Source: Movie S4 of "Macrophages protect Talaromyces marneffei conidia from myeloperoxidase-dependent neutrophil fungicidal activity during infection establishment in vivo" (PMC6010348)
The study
The authors infect zebrafish embryos with the fungus Talaromyces marneffei and test what neutrophils and macrophages each do as infection establishes, partly by changing the numbers of these cells.

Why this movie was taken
It checks a drug-dependent tool used in the study. The living embryo is Tg(mpeg1:Gal4FF/UAS-E1b:Eco.nfsB-mCherry/UAS:Kaede), treated with metronidazole. The macrophage promoter mpeg1 drives Gal4FF, which switches on two reporters: bacterial nitroreductase (nfsB), an enzyme that acts on metronidazole, fused to mCherry (red), and the fluorescent protein Kaede (presumably the green signal). Yellow is presumably red and green overlapping. Fluorescence is laid over a grey transmitted-light image. The caption mentions no fungus. One panel; printed clock from 0 to 590 min over 60 frames, so about 10 min per frame. In the study's experiments metronidazole was 10 mM from 28 to 52 h after fertilisation; embryo age, dose and drug start time for this movie, the body region and scale are not stated.

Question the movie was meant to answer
What happens to the labelled macrophages over time under metronidazole, in number, shape, movement and fluorescence?

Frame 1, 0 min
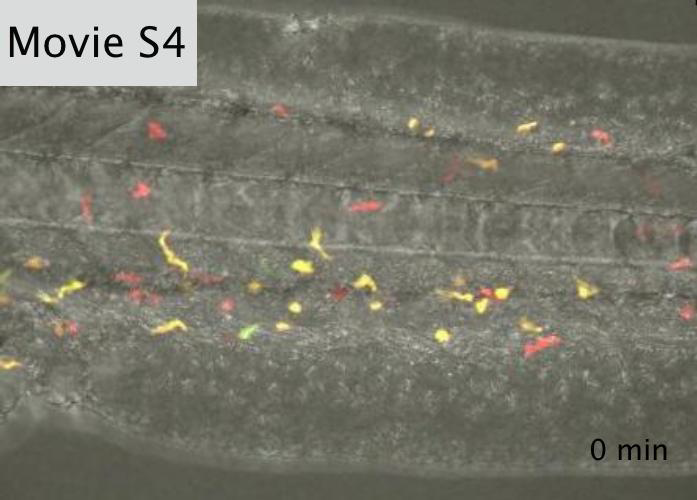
The macrophages of this living embryo carry their own drug-activated kill switch. The mpeg1 promoter makes Gal4FF, which drives both nitroreductase-mCherry and Kaede. In other work, nitroreductase reduces metronidazole to toxic, DNA-damaging products that kill mainly the cell making the enzyme. The movie tests whether these macrophages, which normally crawl through tissue, probe with protrusions and engulf microbes and dead cells, are lost under the drug.

The region looks like the tail, with vacuolated notochord cells along the middle and fin folds above and below. Roughly 40 to 50 labelled cells are present, most of them below the notochord, probably in the caudal haematopoietic tissue and vein plexus, where blood cells form and macrophages gather. Others are scattered over the notochord and the dorsal tissue.

Many macrophages still look healthy, being stretched, bent or branched as crawling cells are. Others are compact and round, which could mean early drug injury, but resting macrophages can look the same and the drug start time is unknown. Many cells carry both reporters, some show only mCherry, and one or so mainly Kaede. Patchy UAS expression probably explains this, although photoconverted Kaede could add to the mCherry signal. Cells lacking mCherry may have little enzyme and so might be spared.

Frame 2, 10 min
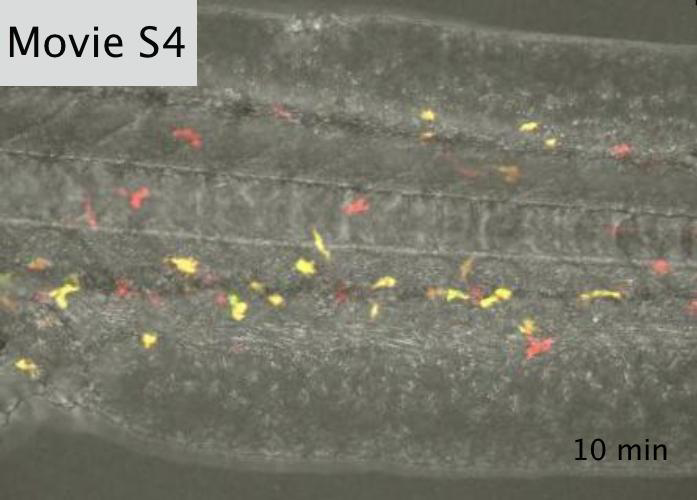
The macrophages are still working as motile cells: within ten minutes most have changed shape or shifted, which requires live actin remodelling and ATP. Over the muscle dorsal to the notochord, an mCherry-only cell has apparently crawled a couple of cell lengths tailward and bent. Just below the notochord, a long, kinked macrophage appears to have pulled in to a broad body with short projections, its branched neighbour has narrowed to a spindle, and a compact cell further along has drawn out into a thin strand, perhaps along a vessel.

Because cells are both shortening and lengthening, compact shape alone is weak evidence of drug injury here. A round cell in the ventral tissue is no longer where it was, but it may have moved or left focus, as no fragments are evident. The mainly Kaede cell now seems to touch a double-labelled one; contact or overlap in depth are both possible. Numbers and brightness are broadly unchanged, so any nitroreductase damage has not yet visibly stopped the population.

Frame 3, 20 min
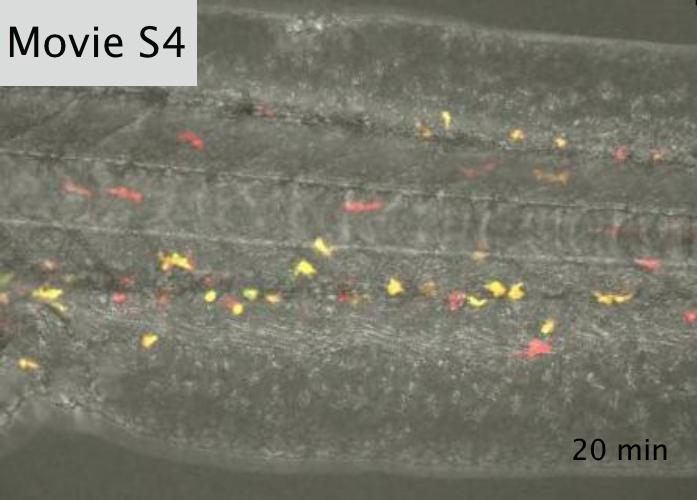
The macrophages still patrol rather than fail: cells over the notochord and muscle are polarising, which needs working actin and myosin. Two mCherry-only cells over the notochord, compact or branched ten minutes ago, have stretched into spindles along the body axis. A third has shifted headward and turned lengthwise. Over the dorsal muscle, a double-labelled cell has moved about a body length tailward while elongating, so movement has no shared direction, as expected of surveillance without a common attractant.

Below the notochord, two joined, elongated double-labelled cells have become two separate, compact bodies. The mainly Kaede cell has apparently come away from the double-labelled cell it was touching and now lies tailward of it, while the mCherry-only cell on its head side has moved up against that same neighbour. This favours brief contacts, or passing at different depths, over stable attachment. Several small cells nearby toward the head are now round; retraction before the next step is as likely as early drug injury. A small ventral cell is no longer evident, but without fragments its death cannot be inferred. Overall, there is no clear depletion yet.

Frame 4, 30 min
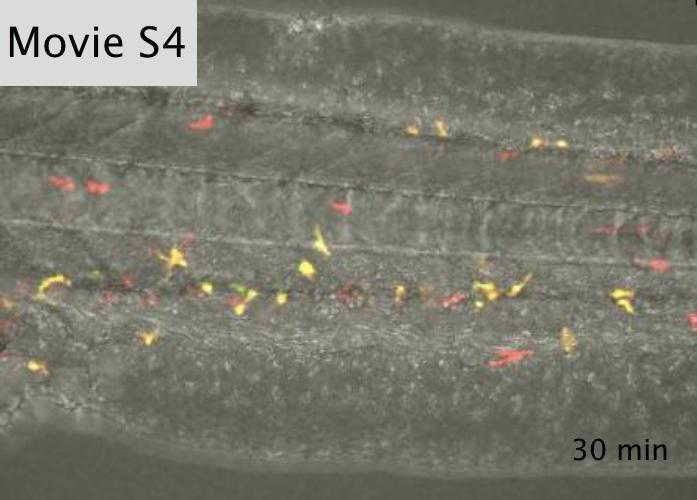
The macrophages are cycling between extension and retraction, so much of the rounding seen so far was reversible. Below the notochord, two neighbouring compact double-labelled cells have re-formed protrusions: one now has a broad, armed body and the other a long process. Nearer the head, another has stretched toward the notochord. The mCherry-only spindles over the notochord have instead shortened and shifted headward, which fits a rear pulled in by actomyosin after the front advanced.

In the ventral tissue, a branched mCherry-only cell has crawled headward and lengthened, while its double-labelled neighbour has moved tailward and become a paler oval, possibly deeper in the tissue. Without Kaede, visible mCherry still reports the nitroreductase fusion, so this cell moves despite making the enzyme.

A crescent-shaped cell beside the armed one has probably contracted to a small round body; a shed fragment is possible. Clear depletion is still absent, so any drug damage has not yet disabled most cells.

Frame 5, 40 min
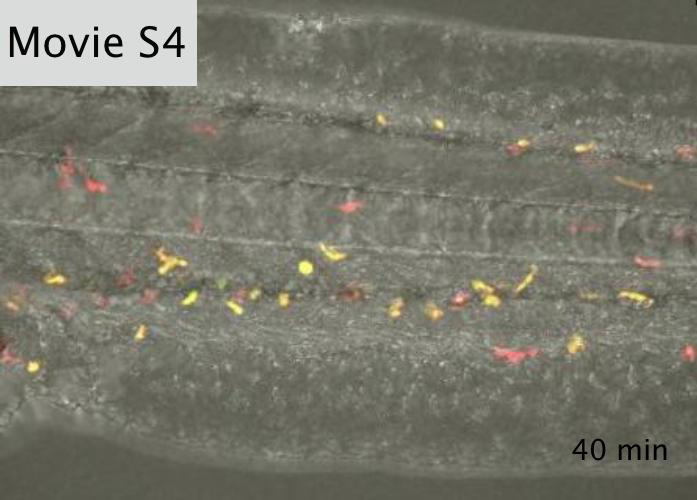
The macrophages keep remodelling and crawling, but one is now a candidate for injury. Below the notochord, a compact double-labelled cell has drawn up into a smooth, bright sphere without moving. Loss of adhesion and cortical contraction early in drug-induced death could do this, but so could rounding before division or a pause between steps. Lasting roundness, blebs or fragments would favour death.

Its neighbour has instead swung round to lie along the notochord edge, and an mCherry-only cell nearer the head has stretched dorsally across the notochord boundary. Over the dorsal muscle, the double-labelled cell has moved tailward and thinned to a strand, probably squeezing between tissue layers. Two cells along the dorsal margin have moved apart, while two others there have become small and round.

The armed cell has drawn in to compact bodies, and the small round body beside it is no longer separate, so it may have been reabsorbed, engulfed or overlapped. The population is not clearly depleted.

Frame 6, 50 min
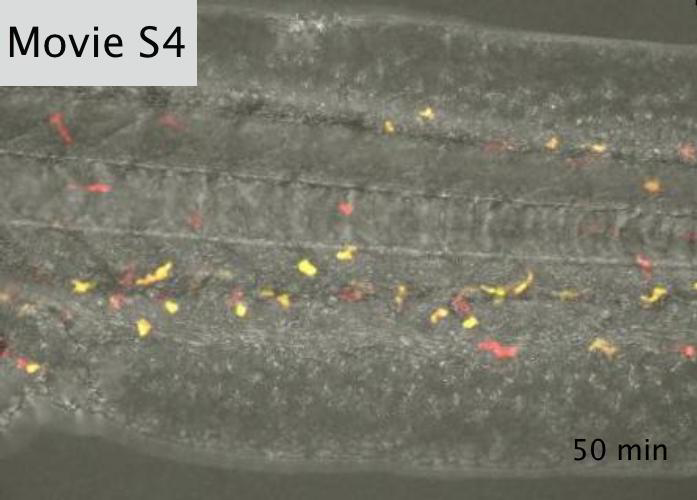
The macrophages are reversing much of their rounding, which weakens the case for early drug death. The bright sphere below the notochord has loosened into a blunt, angular oval in almost the same place, without fragments; it may be re-adhering, although injury is not excluded. The two small round cells along the dorsal margin have regained short projections, so they had probably paused.

Migration continues in several tissues. Toward the head, an mCherry-only cell has apparently left the dorsal notochord edge and stretched over the muscle, while its neighbour trails a thin process. Below them, a branched double-labelled cell has polarised into one long body. The strand over the dorsal muscle has collapsed into a compact body at its tailward end, as expected if the front anchored and the rear contracted.

Other ventral cells, including a mainly Kaede one, have rounded up, so individual cells are asynchronous. No clear depletion is visible.

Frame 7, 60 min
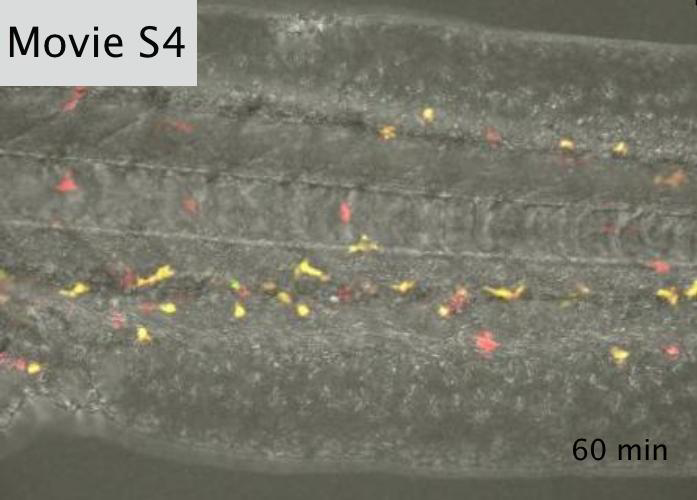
The macrophage flagged as possibly injured has recovered. The double-labelled cell below the notochord that rounded into a sphere has spread again in nearly the same place, sending an arm tailward, so its rounding was a reversible pause rather than death. The neighbour along the notochord edge has also put out several short arms. Both cells still have the adhesion and actin control that a dying cell would lose.

Near the head, an mCherry-only cell has moved headward over the notochord and broadened into a wedge, and another over the muscle has shifted dorsally. The long ventral mCherry-only cell has instead contracted to a compact body with short projections.

One small bright cell in the ventral tissue is no longer separate from its neighbours, while a compact cell has appeared closer to the head. Movement in depth or overlap could explain both, and no debris shows. An hour in, there is still no clear depletion.

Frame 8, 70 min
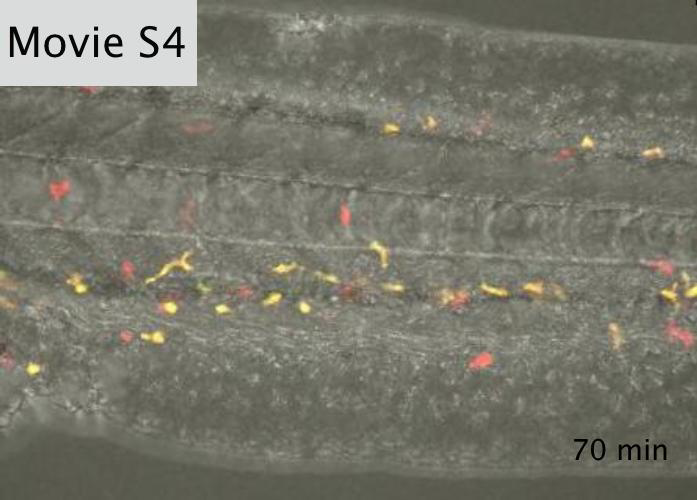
The macrophages are still extending, turning and crawling, so the drug has not visibly disabled their cytoskeleton. Below the notochord toward the head, the long double-labelled cell has drawn out further into a thin body with a forked end, as if testing two paths. The cell along the notochord edge has drawn in its short arms and bent into a hook reaching ventrally.

Where the recovered cell had spread, two smaller double-labelled bodies now lie apart. Its earlier rounding could have been mitotic, but it spread again before any split was seen, so separation of overlapping cells or arrival of a neighbour is equally possible. Neither body is fragmented.

In the ventral tissue, one branched mCherry-only cell has moved toward the fin and become oval, while another has expanded from compact to armed. The double-labelled cell between them has shifted dorsally and turned paler, perhaps by thinning or changing depth. One fewer double-labelled cell is evident dorsally near the tail, but crossing paths make its loss uncertain.

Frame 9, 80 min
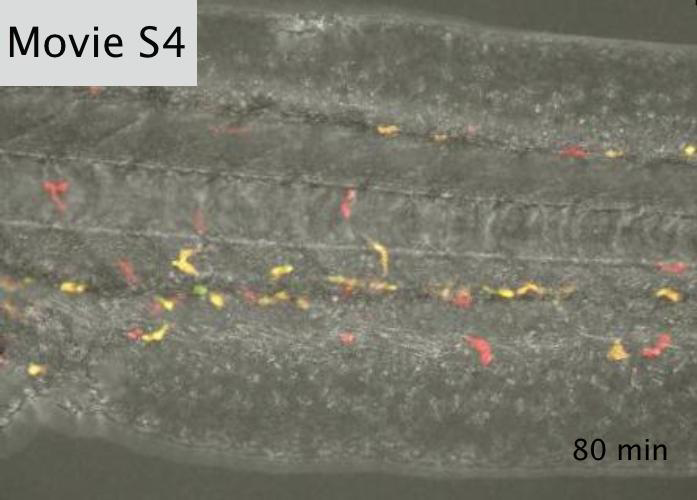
The macrophages keep migrating with working front-and-rear coordination. The forked double-labelled cell below the notochord has pulled its long rear into the forked end and is now a compact, curved body with short arms, as expected if the fork held adhesion while actomyosin drew in the tail. The hooked cell has lengthened ventrally.

In the ventral tissue, two mCherry-only cells have become long and bent, one also moving headward. The double-labelled cell between them has shifted toward the fin, broadened into a triangle and brightened. Its earlier paling was therefore reversible, probably from thinning or depth, and not reporter loss. Along the dorsal margin, two double-labelled cells have apparently moved tailward, one flattening and one rounding.

An mCherry-only cell has newly appeared ventrally, while one of a double-labelled pair near the tail is no longer visible. It may have left the field or overlapped its neighbour. Without fragments or sustained rounding, drug-induced death is still not evident.

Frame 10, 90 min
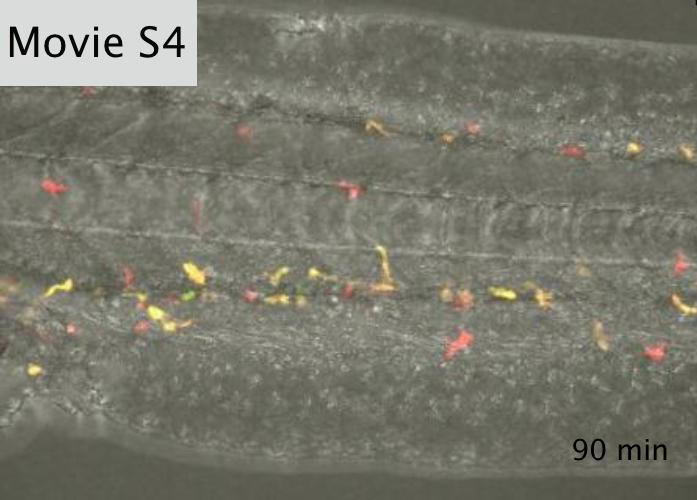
The macrophages are still steering and crawling, now with frequent changes of direction. In the ventral tissue, the long mCherry-only cell has moved headward and turned its axis, while the double-labelled cell has left its triangular shape, moved headward and dorsally, and drawn out into a paler oval. Its brightness has now fallen, risen and fallen again, which fits thinning or depth better than steady reporter loss.

The hooked cell below the notochord keeps lengthening, so it holds adhesions as it reaches. The mCherry-only cell over the notochord has pulled up to the dorsal boundary and bent along it, whereas the thin one over the dorsal muscle has rounded up.

A few very small, Kaede-rich bodies now lie among the cells below the notochord. They could be shed fragments or just parts of cells at another depth; persistence or uptake by neighbours would help distinguish these. The small mCherry-only cell that appeared ventrally is no longer evident there, without an obvious remnant. Overall, the population is not clearly depleted.

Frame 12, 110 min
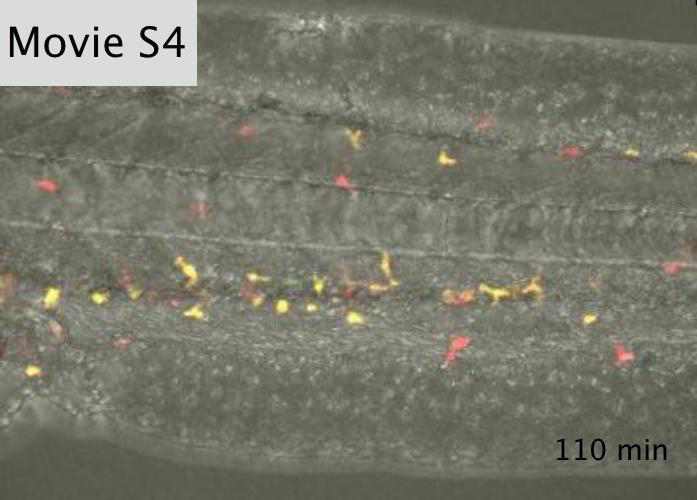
The macrophages are still remodelling and travelling, though a few below the notochord have now become compact and smooth, so these deserve watching for lasting injury. Rounding remains reversible elsewhere: along the dorsal margin, one double-labelled cell balled up and then opened into a Y-shaped body, while its neighbour curled, moved ventrally onto the muscle and put out short arms.

Below the notochord, two double-labelled cells toward the tail have spread until their processes nearly meet, and another has crawled tailward and branched. The hooked cell has shortened. In the ventral tissue, the mCherry-only cell nearest the tail has moved headward, and the pale oval double-labelled cell has moved dorsally, contracted and brightened again, which further supports thinning or depth over reporter loss.

A mainly Kaede sliver persists among the cells, but its changing form cannot distinguish a cell from debris. A double-labelled cell at the tailward edge has probably left the field. Clear depletion is still absent.

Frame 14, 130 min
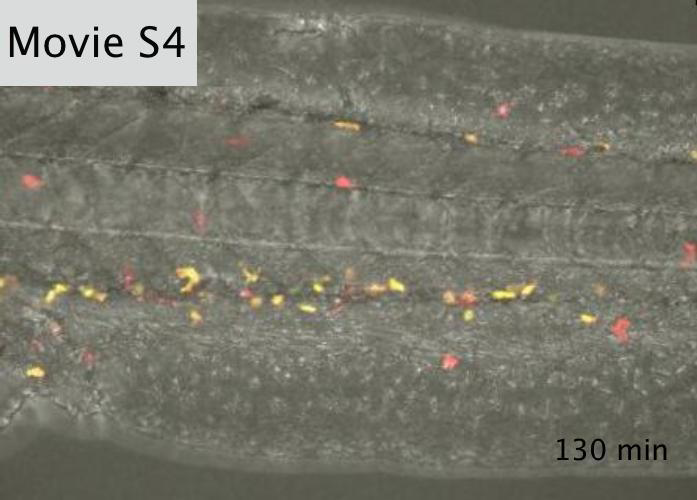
The macrophages still move, but they are slowing, and more of them, especially below the notochord, now have short bodies with few arms. Labelled cells now cover nearly two-thirds of the ground they held ten minutes before, against less than half in the first hour. The once-forked cell nearer the head first reached out toward the notochord and then curled into a compact C, while the hooked cell let go of the notochord edge and contracted to an oval. The two cells whose processes nearly met have pulled in to blunt rods. Coordinated retraction could do this, as could early loss of adhesion from nitroreductase damage; earlier rounding reversed, so persistence is the test.

Of the smooth, compact cells noted at 110 min, about two remain rounded and one has apparently lengthened. Another, lying most ventrally, is no longer evident in its place; with no remnant, departure is as likely as death. At 120 min only, a few slim Kaede-rich bodies lay over the notochord and muscle, two of them upright; they may be cells passing along intersegmental vessels.

Along the dorsal margin, the Y-shaped cell has flattened, while its neighbour stretched along the margin before shortening. Several double-labelled cells there show relatively more mCherry, perhaps through depth or Kaede photoconversion. In the ventral tissue, one mCherry-only cell has contracted toward the fin and another has moved dorsally. Broad depletion is not yet visible.

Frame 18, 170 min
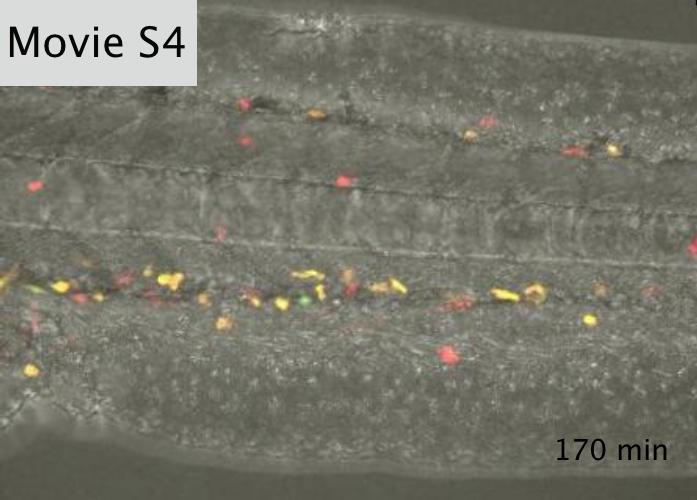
The macrophages are still remodelling, but as a population they are slowing well before any has visibly broken up. The median shift in ten minutes has been about half that of the first hour since 120 min, as expected if damage is beginning to disable adhesion or the cytoskeleton, although a spontaneous pause is possible. Three mCherry-only cells, at the dorsal margin, the dorsal notochord boundary and over the notochord near the head, have hardly moved for 40 min or more.

Some cells below the notochord still crawl. The C-shaped cell extended headward and then drew its body after the extension, ending compact and lumpy, while a branched double-labelled cell nearby rounded and then apparently lengthened tailward. Another mCherry-only cell over the notochord descended to its ventral edge, stretched along it and shortened again.

Toward the tail, a double-labelled cell has become a ring around a dark centre. It may hold a large vacuole or engulfed material, or simply have curled, and vacuolation could also accompany injury. The ventral mCherry-only cell moved dorsally and is now pale and diffuse; depth could explain this as well as failing integrity.

A small, round, mainly Kaede body has appeared and shifted tailward, and could be a cell or a fragment. Several double-labelled cells in the ventral tissue are now nearly spherical. These are stronger candidates for injury if they stay round, but the population is not clearly depleted.

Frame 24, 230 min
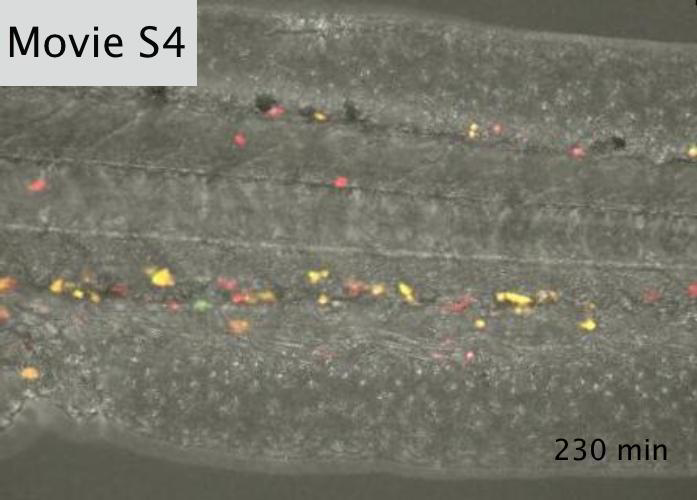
Most macrophages have now nearly stopped moving, and at least one shows the breakdown expected of death. Since 180 min the median shift in ten minutes has been only about a quarter of that in the first hour, so loss of motility came before visible destruction. The mCherry-only cell in the ventral tissue stayed bright and compact until about 200 min, became grainy, and within 30 min was reduced to faint patches and a small round body. Nitroreductase damage could do this; a cell moving out of focus is less likely to leave such separate pieces, but uptake by a neighbour was not seen.

A few cells are still working. The small, mainly Kaede body stretched into a rod, passed a double-labelled cell and moved headward, so it was more probably a living cell than a fragment. The mCherry-only cell at the ventral notochord edge paled as it left and apparently joined the cells below. The ring-shaped cell has lost its ring and become pale and lumpy, a possible injury.

Along the dorsal margin, a double-labelled cell is now two dots, and another is gone from beside a darkening pigment cell, which may hide it; a cell at the tailward edge could be the same one. The population is thinning slightly at most.

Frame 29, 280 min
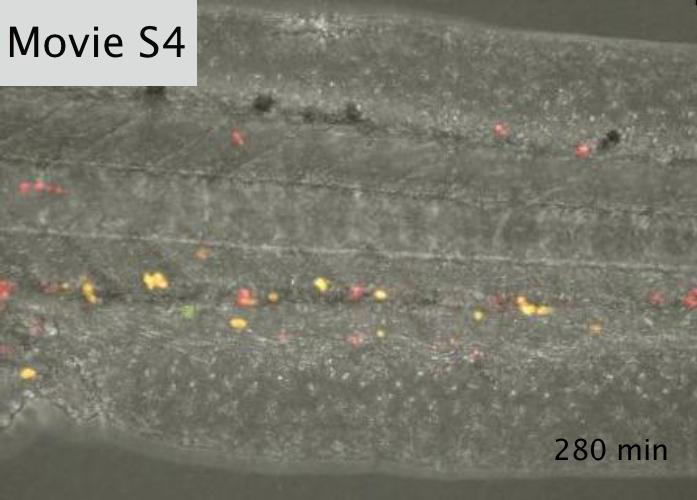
The macrophage population is now clearly thinning, both outside the main cluster and within it, as expected if nitroreductase damage is reaching a lethal level in many cells. Total labelled area has fallen by about a third since 230 min, and by a similar share below the notochord. Along the dorsal margin, the double-labelled cell that had become two dots shrank to one and vanished by 250 min, so it was probably breaking up. An mCherry-only cell beside pigment and its double-labelled neighbour disappeared soon after. The cell at the dorsal notochord boundary, immobile and steadily bright for over two hours, stretched, paled and was gone by 260 min. So sudden a loss after steady signal does not look like bleaching.

Below the notochord, one double-labelled rod became beaded and disappeared. Toward the tail, the blunt rods rounded into lobes at 240 to 250 min and were then replaced by small Kaede-rich and mCherry-rich bodies. Near the head, another double-labelled cell was left as mCherry patches. The grainy ventral remnants persist. Over the notochord near the head, an mCherry-only cell has abruptly become a row of beads, through fragmentation or extreme stretching.

Some cells still remodel: one below the notochord extended before rounding, and the mainly Kaede cell edged headward, perhaps spared by low enzyme.

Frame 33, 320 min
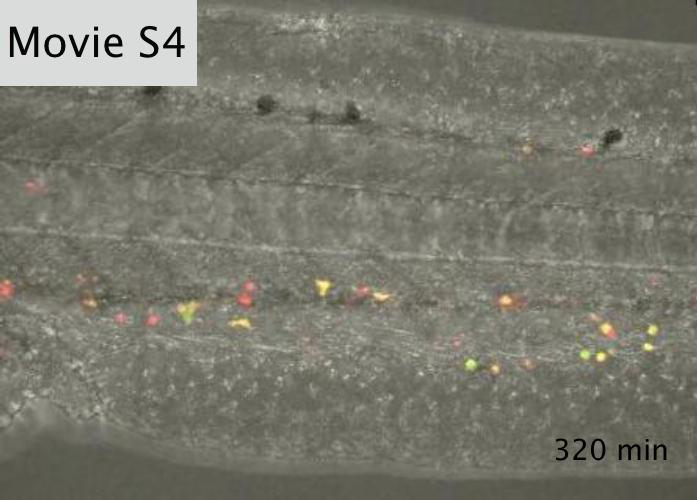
Macrophages are being lost inside and outside the main cluster, probably as nitroreductase damage becomes lethal. The largest double-labelled cell below the notochord, the former C-shaped cell, had stayed nearly fixed, becoming lobed but no dimmer; it was bright at 300 min and gone at 310 min, leaving nothing in place. Bursting or sudden detachment fits this better than gradual fading. The mCherry-only cell over the dorsal muscle turned grainy and was gone by 300 min, and one on the dorsal margin shrank and vanished by 310 min. The double-labelled ventral cell nearest the head paled, then disappeared. The row of beads near the head broke into pieces and faded, favouring fragmentation over stretching.

Below the notochord toward the tail, small, round, Kaede-rich bodies clustered at 290 to 300 min, were absent at 310 min and reappeared scattered more ventrally at 320 min. Detached, rounded cells or fragments carried by blood in the vein plexus could explain such jumps, and a thin streak there at 310 min may be one in motion. Single round bodies had already come and gone at 110 and 210 min, so some labelled cells may circulate normally. Their arrival makes a raw count a poor measure of survival.

One round double-labelled cell became triangular, perhaps still remodelling. Another had split into two bodies by 300 min, and these lay joined as a crescent at 320 min. The mainly Kaede cell now overlaps a double-labelled body, through contact, uptake or depth.

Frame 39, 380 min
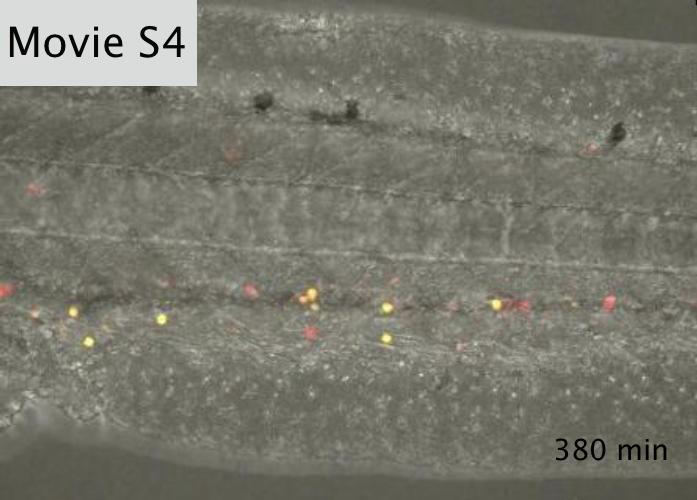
Drug-dependent death now probably reaches the last anchored cells of the main cluster below the notochord. The triangular double-labelled cell, which I had counted as a possible survivor, split into several small bodies by 340 to 350 min. They have stayed together, as expected of a dying cell breaking up rather than crawling. In other work, killing by this enzyme and drug has involved apoptosis, necroptosis and parthanatos (PMC13474575), and these shapes do not tell which. The pieces lying as a crescent rounded into one body, broke into pale, mostly mCherry fragments and were gone by 370 min. A pair of mCherry-only bodies nearby, almost fixed for over an hour, lost one member at 370 min while the other dimmed. Another double-labelled cell toward the tail has become grainy mCherry patches. mCherry resists acid quenching and keeps fluorescing in lysosomes (PMC3931630), so remnants could keep it longer than Kaede, although this is only a guess here.

The mainly Kaede cell separated from its overlapping partner, stayed round, paled and vanished by 370 min, so low enzyme did not clearly spare it. The last dorsal-margin cells have disappeared or faded.

Smooth, bright, round bodies keep changing place between frames, and one at 370 min looks displaced between exposures. This supports drift or blood flow, so the six or so now visible are not evidence of recovery.

